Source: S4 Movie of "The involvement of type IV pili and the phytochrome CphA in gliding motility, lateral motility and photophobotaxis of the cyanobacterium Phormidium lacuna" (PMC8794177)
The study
The authors insert a kanamycin resistance cassette into chosen genes of the filamentous cyanobacterium Phormidium lacuna (type IV pilus genes and the phytochrome gene cphA) and compare mutants with wild type on agar, in liquid and in light-response tests.

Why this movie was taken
It is the cphA mutant's example in the liquid-medium series, which has one movie per strain. Filaments were grown without kanamycin, treated with an Ultraturrax rotating knife, which separates filaments and cuts long ones shorter, and put in liquid f/2 medium in a 5 cm Petri dish without agar. Single panel, colour transmitted-light microscopy, 10x objective; no fluorescent marker is described. According to the methods, recordings are 30 s long and not time lapse. No clock or scale bar is visible in the frames supplied. The caption and file order give cphA; the order in which the main text cites S4 and S5 could instead suggest the pilA1' strain, so the genotype is slightly unsure.

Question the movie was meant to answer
Do filaments of this mutant move in liquid medium, and if so, how?

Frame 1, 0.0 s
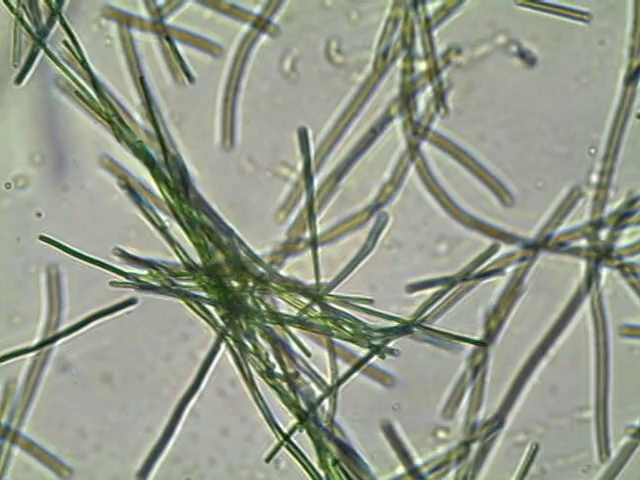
Phormidium lacuna grows as unbranched filaments, each a chain of photosynthetic cells joined end to end. Their chlorophyll and phycobiliproteins supply most of the natural contrast here, though focus alters their apparent tint. On surfaces the filaments glide along their long axis and can reverse. The pilus genes targeted in this study point to type IV pili as the motor: in other bacteria these protein fibres extend, attach and retract, driven by ATPases. CphA is a phytochrome, a light sensor rather than a motor part, so its loss might alter responses to light while leaving motility intact. If this is instead the pilA1' strain, the major pilin would be affected and the prediction changes.

Liquid tests what the filaments can pull against without agar: the dish floor, or probably one another. Many filaments already lie together in a dense, partly aligned bundle with free ends splaying outward, while others lie singly or cross at different depths, as their varying focus shows. Short pieces with blunt ends fit cutting by the rotating knife, which evidently left, or was followed by, clustering. Adhesion, entanglement or active gathering could each explain the bundle; one frame cannot show whether any filament is moving.

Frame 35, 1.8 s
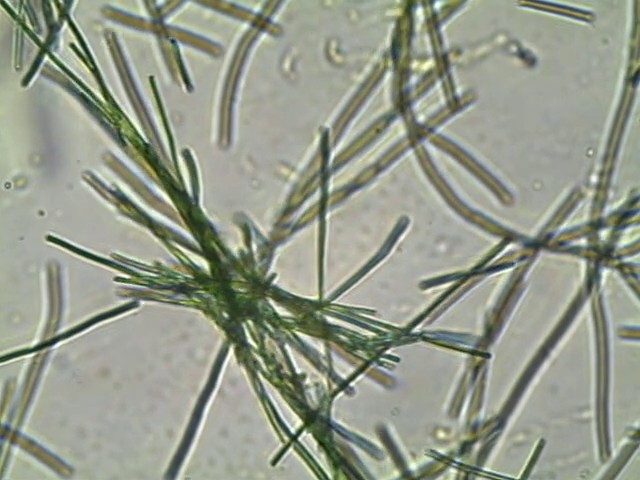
The filaments are moving in liquid without agar, mainly within the bundle. At one flank several filaments slide lengthwise out of the core by a few filament widths, while free ends on the far side shift the other way and short tips peel out of the main cord. Many single filaments nearby barely move, so stage drift or a uniform current cannot explain this. The pattern fits filaments pulling on one another, each serving as a substrate for its neighbours, probably through type IV pili; local flow or passive dragging could still carry some free ends.

Beside the bundle, a bent filament straightens abruptly between about 0.6 and 0.9 s. It probably stored elastic strain while held at a contact and sprang back when that contact slipped, which implies real mechanical load between filaments. If this is cphA, motility evidently does not require this phytochrome. Movement alone does not settle the genotype, because filaments also shift within a bundle in the companion recording labelled pilA1'.

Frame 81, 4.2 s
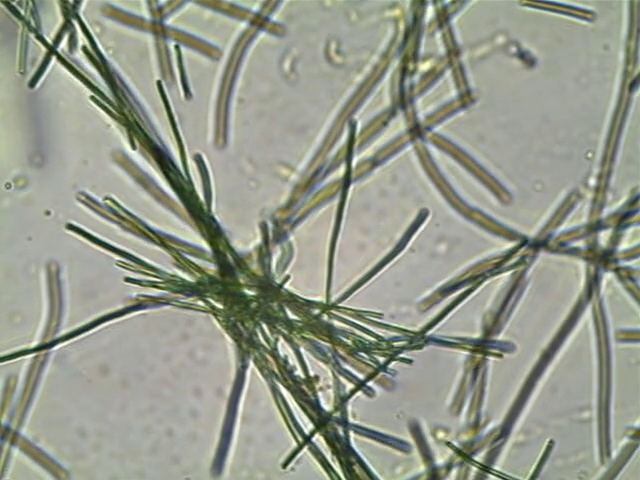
The bundle now moves as a mechanically linked body, while its filaments still shift against one another. The core and most of its splayed ends travel about two filament widths the same way, steadily rather than in a jerk, while many single filaments around it stay put. A filament hanging from the core swings through a clear angle, as if levered by its attached end.

On the trailing flank, one tip moves toward the core by more than its neighbours, while an adjacent pair swings across and slightly outward. Such opposed movement is hard to explain by uniform flow and favours filaments pulling on each other, probably by pilus attachment and retraction; unequal passive dragging remains possible. The shared travel is weaker evidence for pulling: a small particle suspended beside the bundle moves about half as far in much the same direction, so gentle flow at that depth probably carries part of it.

Beside the core, a filament becomes more bowed, consistent with compressive load building at its contacts. The core spreads and shows gaps, so the bundle is rearranging without visibly tightening.

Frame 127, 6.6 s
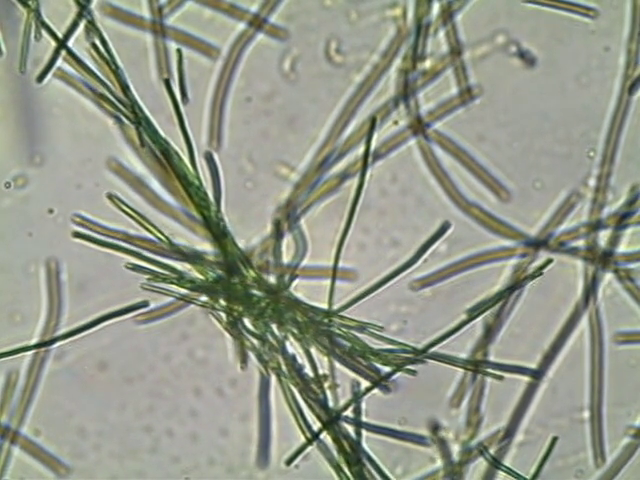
The bundle keeps drifting the same way as before, but its filaments now rearrange more independently. A filament lying below the focal plane comes out from beneath the core between about 4.9 and 5.8 s, then stops lengthening into view and only pivots slightly. Such a quick start and stop fits release followed by renewed anchoring, or a brief pull; it may have swung out from behind the bundle rather than glided.

Tips on the leading side travel farther than most on the trailing side, so the bundle is loosening as well as moving. The filament hanging from the core swings on until nearly upright. Just ahead, a short filament leaves a neighbour and comes to lie along a longer one, most of this by 5.4 s. That exchange of partners suggests transient lateral adhesion, probably by pili or surface polysaccharide, which would let filaments gather, slide and regroup without agar. Single filaments nearby mostly remain still, so contact with others seems to matter.

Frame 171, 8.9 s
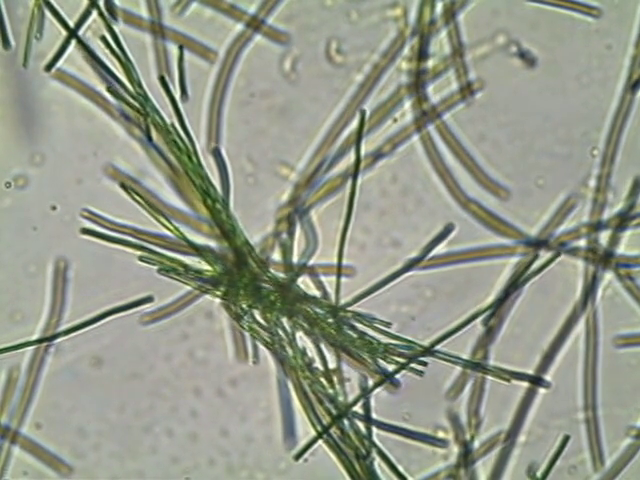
The bundle's drift continues, but its trailing tips now travel about as far as its leading tips, some farther. The lengthwise loosening I described earlier has therefore not continued, although the cord leading from the core frays into separate strands.

Individual filaments also move against this shared drift. At the upper edge of the core, a filament slides into view mainly between 6.6 and 7.7 s. On the leading side, one arm of a V-shaped pair slips lengthwise by several filament widths while its partner moves only about one, which is hard to attribute to flow. The filament that emerged beneath the core is now drawn partly back and swung along, consistent with attachment to the bundle.

Farther out, a curved, out-of-focus filament steadily straightens until its free end overlaps an outlying bundle filament. Contact is uncertain because they may lie at different depths. Pulling by pili at shifting contacts probably combines with elastic recoil and passive dragging; some lone filaments beside the bundle also shift, so weak local flow may contribute.

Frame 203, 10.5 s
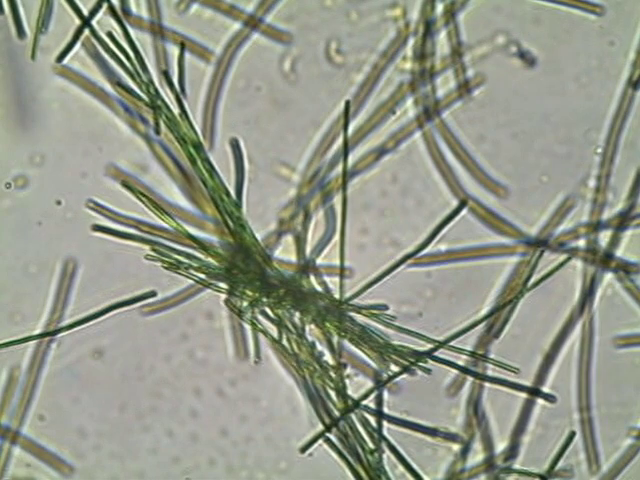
The bundle still drifts the same way, but its filaments behave like levers jointed at the core rather than a rigid raft. The upright filament swings its free end against the drift while its base is carried forward. The filament next to it projects about two filament widths farther, probably by sliding outward.

Contacts break and form at different speeds. On the leading side, two filaments that lay together spring apart between about 9.9 and 10.3 s, which suggests an adhesion giving way under load. Beside the upper cord, a short curved filament pulls steadily clear of its neighbour's end. Below, the filament that had emerged from beneath the core swings against the trailing cord and is hardly distinguishable from it by 10.5 s, though it may simply lie behind it.

Pilus retraction at shifting contacts could drive this, with passive levering and recoil adding to it. The sharp lone filament beside the bundle and a suspended particle move about two-thirds as far as the core in the same direction, so flow probably carries much of the shared drift. It would not swing one filament backward or split a pair.

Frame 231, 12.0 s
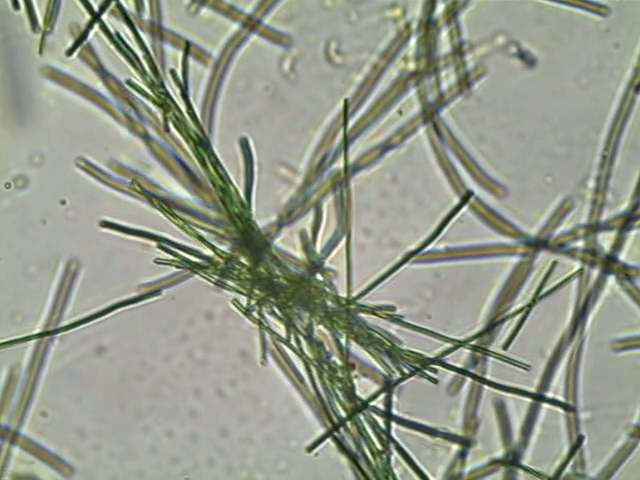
The bundle keeps drifting as one loosely jointed body, but a filament at its trailing edge now swings away from its neighbours and against the drift. Its tip rises slowly at first, then faster after about 11.2 s, while the adjacent in-focus tips travel with the core. At the same time, a blurred end on the opposite side of the core draws inward. The two segments line up before and after, so they are probably one long filament passing beneath the core, pivoting there and sliding slightly lengthwise.

A stiff filament held near its middle would act this way if pili, its own or its neighbours', pulled on one side of the pivot. Release of stored strain could also contribute, although the movement lasts longer than the earlier snaps.

The upright filament's base is carried forward while its tip stays almost in place. Far from the core, a single blurred filament swings its lower end against the bundle's drift, so movement is not confined to the bundle, and a uniform current cannot explain both.

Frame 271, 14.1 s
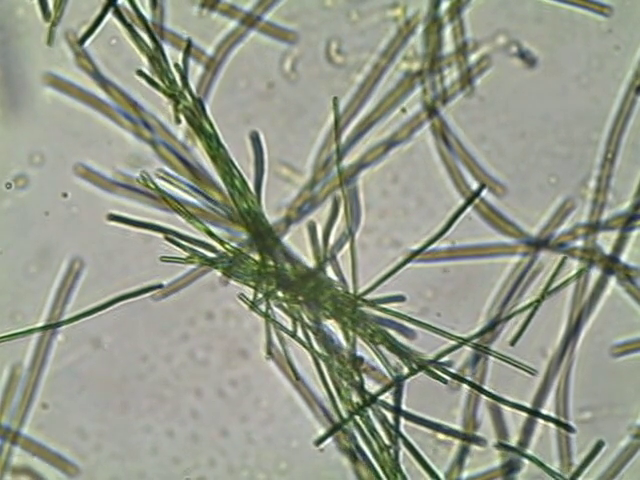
The bundle is still drifting, and its filaments now pull apart where they splay from the core. On the leading side, one filament swings away from its neighbour by about two widths or more, mostly by 13.0 s, then stalls and swings slightly back. The neighbour hardly changes height, so shared drift cannot explain this; a pull that ends, or opposing pulls at its contacts, probably does. Close by, a blurred filament end emerges from the core by about 12.7 s and afterwards mainly travels with it.

On the trailing side, a filament becomes distinct beside the splayed tips after about 13.4 s. It may be the blurred one that lay there at 12.0 s, drawn toward the core and rising into focus, though its overlap with another filament hides the transition.

The upright filament has tipped past vertical, its tip now moving against the drift. The sharp lone filament on the trailing side shifts by about its own width with the drift, while a blurred end slides past it toward the core about twice as far. Behind the upper cord, another blurred filament moves its end against the drift by about three in-focus widths. Flow probably contributes to the shared drift, but no single current gives all three movements.

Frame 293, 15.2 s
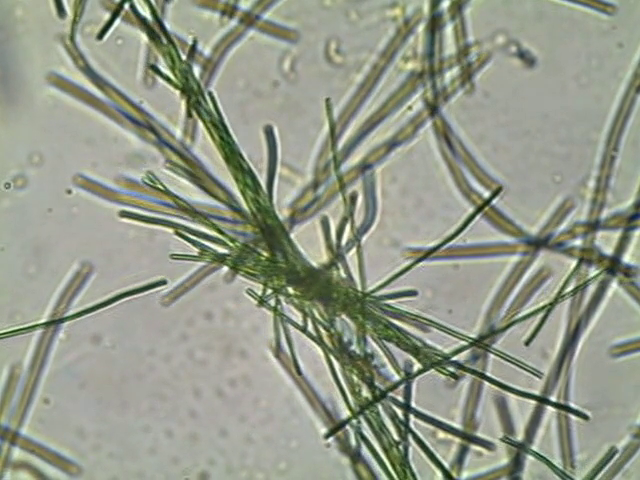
The bundle keeps drifting as a jointed body, but two filaments on its leading side now swing toward each other instead of apart. The lower one steadily rises and travels about twice as far as its upper neighbour, which drops slightly, so the gap between their tips narrows. Uniform flow would not do this; pili pulling across shifting contacts probably would, although rotation of their bases within the core could passively steer both.

The upright filament leans further: its base is carried forward while its tip moves slightly against the drift. Beside it, a curved, blurred filament rises by about its own width relative to the neighbouring short ends, consistent with lengthwise sliding out of the bundle, though a swing could look similar. The blurred end that had emerged from the core's leading side fades behind in-focus filaments, so it was drawn back or pivoted beneath them.

Most out-of-focus filaments stay put, but a lone one on the trailing side swings its upper end with the drift while its lower part barely moves. Some weak flow or unseen contact therefore remains possible.

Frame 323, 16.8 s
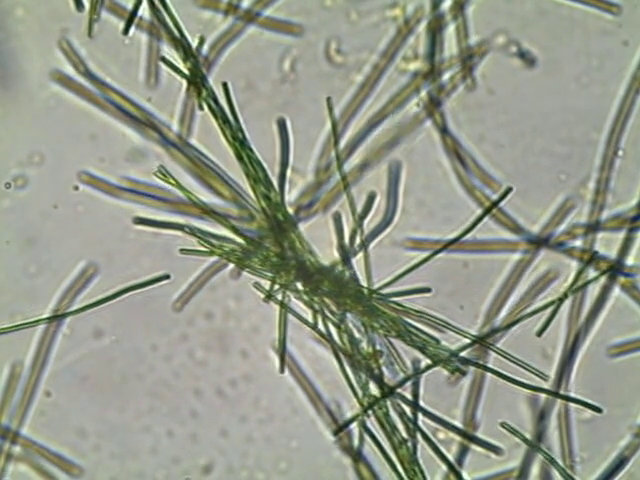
The bundle keeps drifting as a jointed body, and the sharpest new movement is a reversal below the core. A filament hanging there hardly moves its tip until about 16.0 s, then swings it steadily against the drift while its base advances, ending nearly vertical. A pull from one side, probably by pili on this filament or a neighbour, would explain the delayed start; rotation of its attachment in the core is an alternative.

Along the upper cord, a filament splays its tip from the strands, opening a clear gap by about 16.0 s, so lateral adhesion seems to be loosening there. The curved, blurred filament beyond the core carries its end about twice as far as its short neighbour, consistent with levering or further outward sliding.

The two leading filaments continue to converge, so their approach was not a brief fluctuation. A suspended particle beside the bundle covers about three-quarters of the core's distance in the same direction, so flow probably carries much of the drift at this depth. It does not explain the delayed swing against it.

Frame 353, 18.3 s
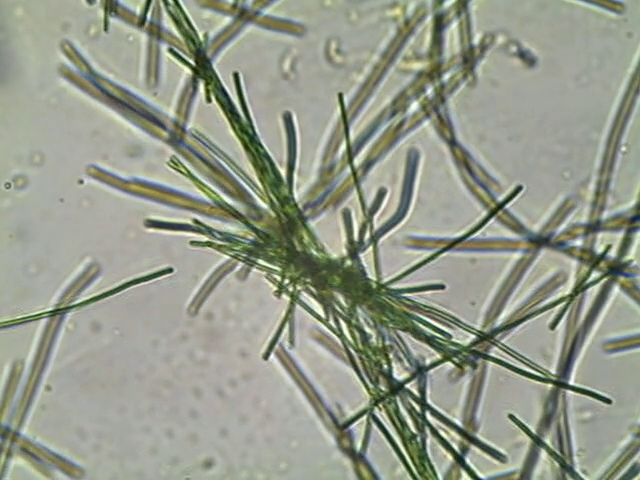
The bundle keeps drifting, and the filament hanging below its core has swung from nearly vertical to clearly tilted, its tip moving steadily against the drift while its base advances. A second, blurred filament becomes distinct beside it after about 17.6 s, so the two had probably overlapped. Such a sustained swing suits continued pulling by pili or rotation of its base better than a single elastic recoil.

The upright filament reverses: its tip now advances slightly more than its base, so its leaning has stopped. The two leading filaments no longer converge; the lower one travels a little farther, perhaps sliding outward. The curved, blurred filament again outpaces its short neighbours.

Between the upper cord and the trailing filaments, a thin filament becomes distinct by about 17.3 s, then moves with the core. It may have peeled from the cord or risen into focus. The sharp lone filament on the trailing side and a suspended particle both move about two-thirds to three-quarters as far as the core, so flow probably drives much of the shared drift, though not the opposed swing below the core.

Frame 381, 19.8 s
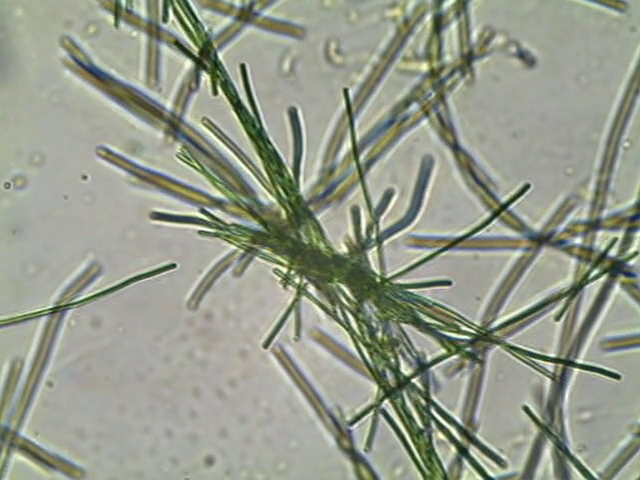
The bundle still drifts, and on its leading side the approach I thought had stopped now becomes a crossing. The lower filament's tip swings steadily by several widths across its thinner neighbour, so the neighbour's end now projects from the opposite side. Such scissoring shows that one filament can pivot past another without sticking firmly; pilus pulling at contacts near the core could drive it, or their bases may be rotating.

Below the core, the hanging filament tilts further and parts from its blurred companion, extending its sustained swing. The curved, blurred filament again outruns its short neighbours, but its tip now dips while they stay level or rise slightly, which favours levering over the outward sliding I suggested earlier.

On the trailing side, a blurred filament swings its tip about twice as far sideways as the in-focus tips beside it. The sharp lone filament and a suspended particle travel over half as far as the core in the same direction, so flow probably contributes much of the shared drift but cannot explain these unequal swings.

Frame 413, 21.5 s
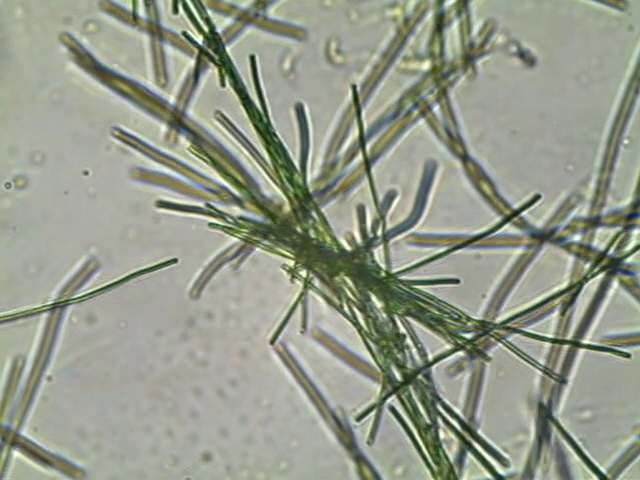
The bundle keeps drifting as a jointed body while its fan of filaments spreads at one place and closes at another. On the trailing side, a blurred filament steadily swings its tip by about two widths or more away from a deeper one, which becomes distinct by about 20.4 s and scarcely moves. The two had probably overlapped, with only the swinging filament carried along or pulled by the bundle.

On the leading side, a long filament below the core raises its tip steadily by two to three widths while its neighbour's end drops slightly, opening a fork. Higher up, another filament dips by about one width. These opposed swings fit local pulls, probably by type IV pili, or turning of the filament bases in the core, better than uniform flow.

The filament hanging below the core now moves its tip with the drift, so its sustained counter-swing has stopped, perhaps because a contact released. The sharp lone filament moves nearly as far as the core and in a similar direction, so flow probably carries much of the shared drift.

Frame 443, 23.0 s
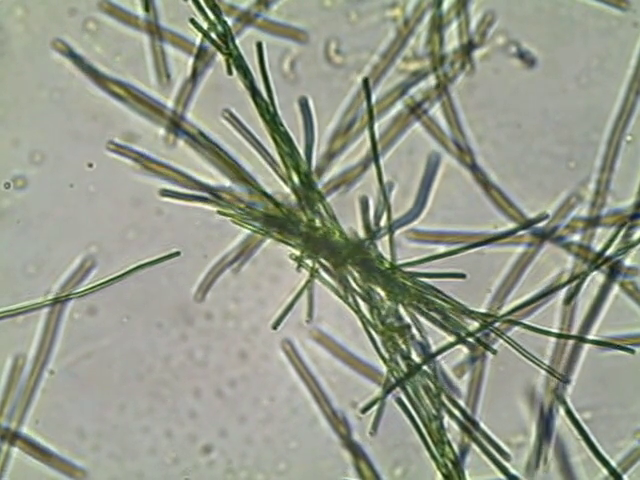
The bundle's drift continues, but on its trailing side two blurred filaments abruptly reverse together. Until about 22.5 s the longer one is nearly still and its neighbour travels with the drift; then both swing their tips outward and against it, while the in-focus tips below advance. The shorter one sweeps across a third blurred filament, and the longer one closes over an in-focus strand that had projected beside it. Such shared timing suggests one contact, deeper in the core, that either released stored strain or began pulling on both; pili could do either, but a passive turn of a common attachment would look the same. A separate blurred filament away from the bundle also just begins to turn back, so a change of flow at that depth is another possibility.

On the leading side, a long filament dips its tip by two to three widths while the core rises, and closes its fork with the short filament below, which rises less than the core. A dip against the shared movement again points to local forces. The sharp lone filament shifts by about its own width and a suspended particle slightly farther, about three-quarters of the core's travel, so flow probably carries much of the shared drift.

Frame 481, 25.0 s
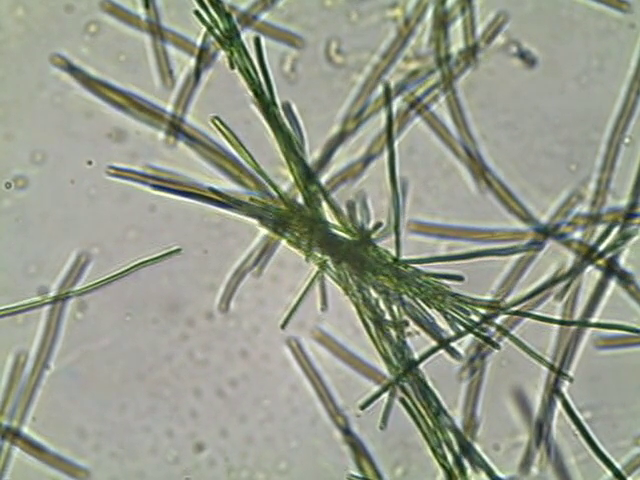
The bundle's drift slows to less than half its previous rate, while several filaments fold back in toward it. Beyond the core, the curved, blurred filament that had outrun its neighbours reverses: its end retreats steadily, faster after about 24.0 s, passes behind the upright filament and fades. It was probably drawn back, or pivoted deeper, by a contact hidden in the core. The upright filament does the opposite, its tip advancing well ahead of its base.

Two blurred filaments close on the upper cord from opposite sides, and on the trailing side two splayed tips draw together, mostly by 24.0 s. On the leading side, a long filament dips by several widths while another farther down rises. One current could hardly drive such converging swings; pili pulling across shifting contacts probably could, with passive turning at the core as the alternative. An in-focus strand also becomes distinct by about 23.7 s, having risen into focus or emerged from behind others.

The sharp lone filament and a suspended particle slow together with the core, which supports flow as a main carrier of the shared drift. The swings continue as that drift slackens, so they probably have another source.

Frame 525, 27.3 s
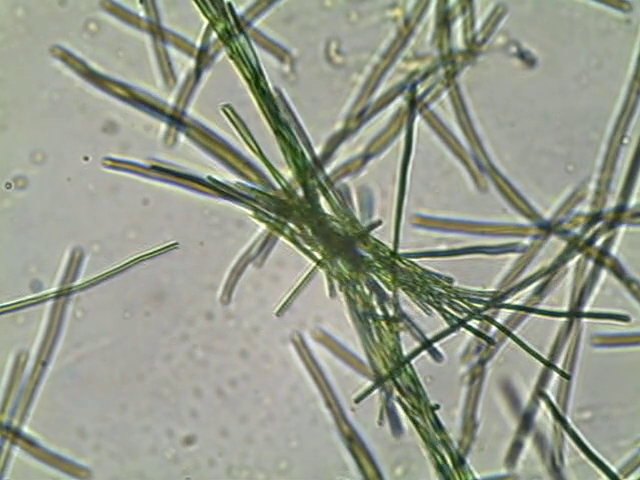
The bundle's forward drift has stalled, and after about 26.1 s the core slips back by roughly a filament width. The sharp lone filament and a small suspended particle slip back with it, so weak flow probably drives much of this reversal.

Inside the bundle, local forces still act. The upright filament swings its tip forward past vertical, mostly before 26.1 s, while its base hardly moves and then slips back. On the leading side, one horizontal filament's end withdraws about two widths, and the long filament below it raises and retracts its tip; both exceed the core's shift, which fits inward sliding or passive swinging.

The cord below the core narrows as its outer strands close in, and a splayed tip folds into the upper cord. Lateral adhesion, probably with pilus retraction, could gather them. On the trailing side, a dark strand appears to scissor across its blurred neighbour, though a focus change could mimic this.

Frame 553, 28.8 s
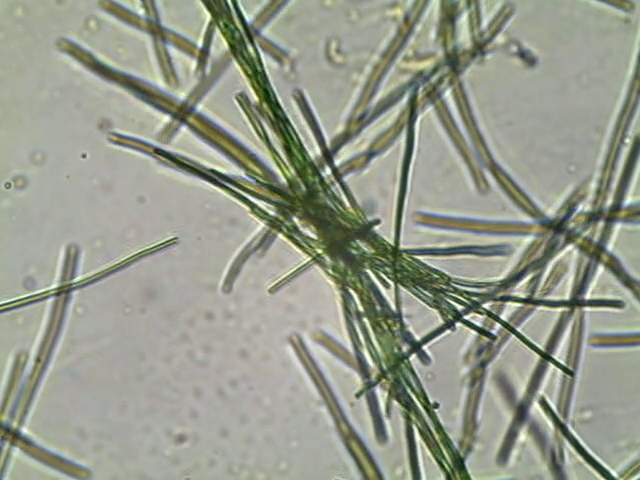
The core nearly stops travelling, but its attached filaments go on swinging, so they do not depend on shared drift to move. Two splayed filaments on the trailing side pivot steadily toward the upper cord, the outer, blurred one by about three widths or more. The short filament hanging below the core swings the same way, while a blurred end farther down the lower cord shifts against the earlier drift.

Beside the upper cord, a blurred filament separates and becomes distinct by about 28.0 s, having swung out or changed depth. On the leading side, a horizontal filament's end withdraws steadily toward the core, consistent with sliding inward or tilting out of focus.

The sharp lone filament and the small particle shift by no more than about a filament width, much like the core, so flow at this depth is too weak to explain the larger swings. Pili pulling at shifting contacts remain the likely cause, with elastic recoil contributing. Movement in liquid thus persists near the recording's end, chiefly among filaments in contact; if this is cphA, the phytochrome is not required for it.

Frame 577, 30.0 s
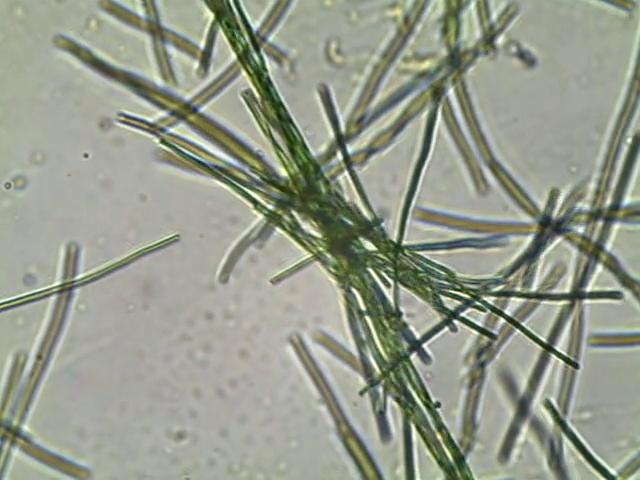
The bundle's filaments are still swinging as the recording ends, while the core scarcely travels. The filament that had separated beside the upper cord steadily pivots away by about two widths, and the upright filament tilts the same way over a nearly fixed base. On the trailing side, the outer splayed tip keeps closing on the upper cord, and a blurred filament becomes distinct beneath it, probably as they part.

On the leading side, a dark, curved filament raises its end steeply, distinct by about 29.6 s, so it turns opposite to the trailing tips. Neither rigid rotation nor uniform flow would give these opposed turns; the sharp lone filament and small particle shift only slightly. Pilus retraction at contacts probably drives them, with recoil or shifting bases contributing.

This strain therefore moves in liquid, chiefly by pivoting and rearranging within a bundle. If it is cphA, that movement does not require the phytochrome; without a wild-type comparison, subtler differences remain open.

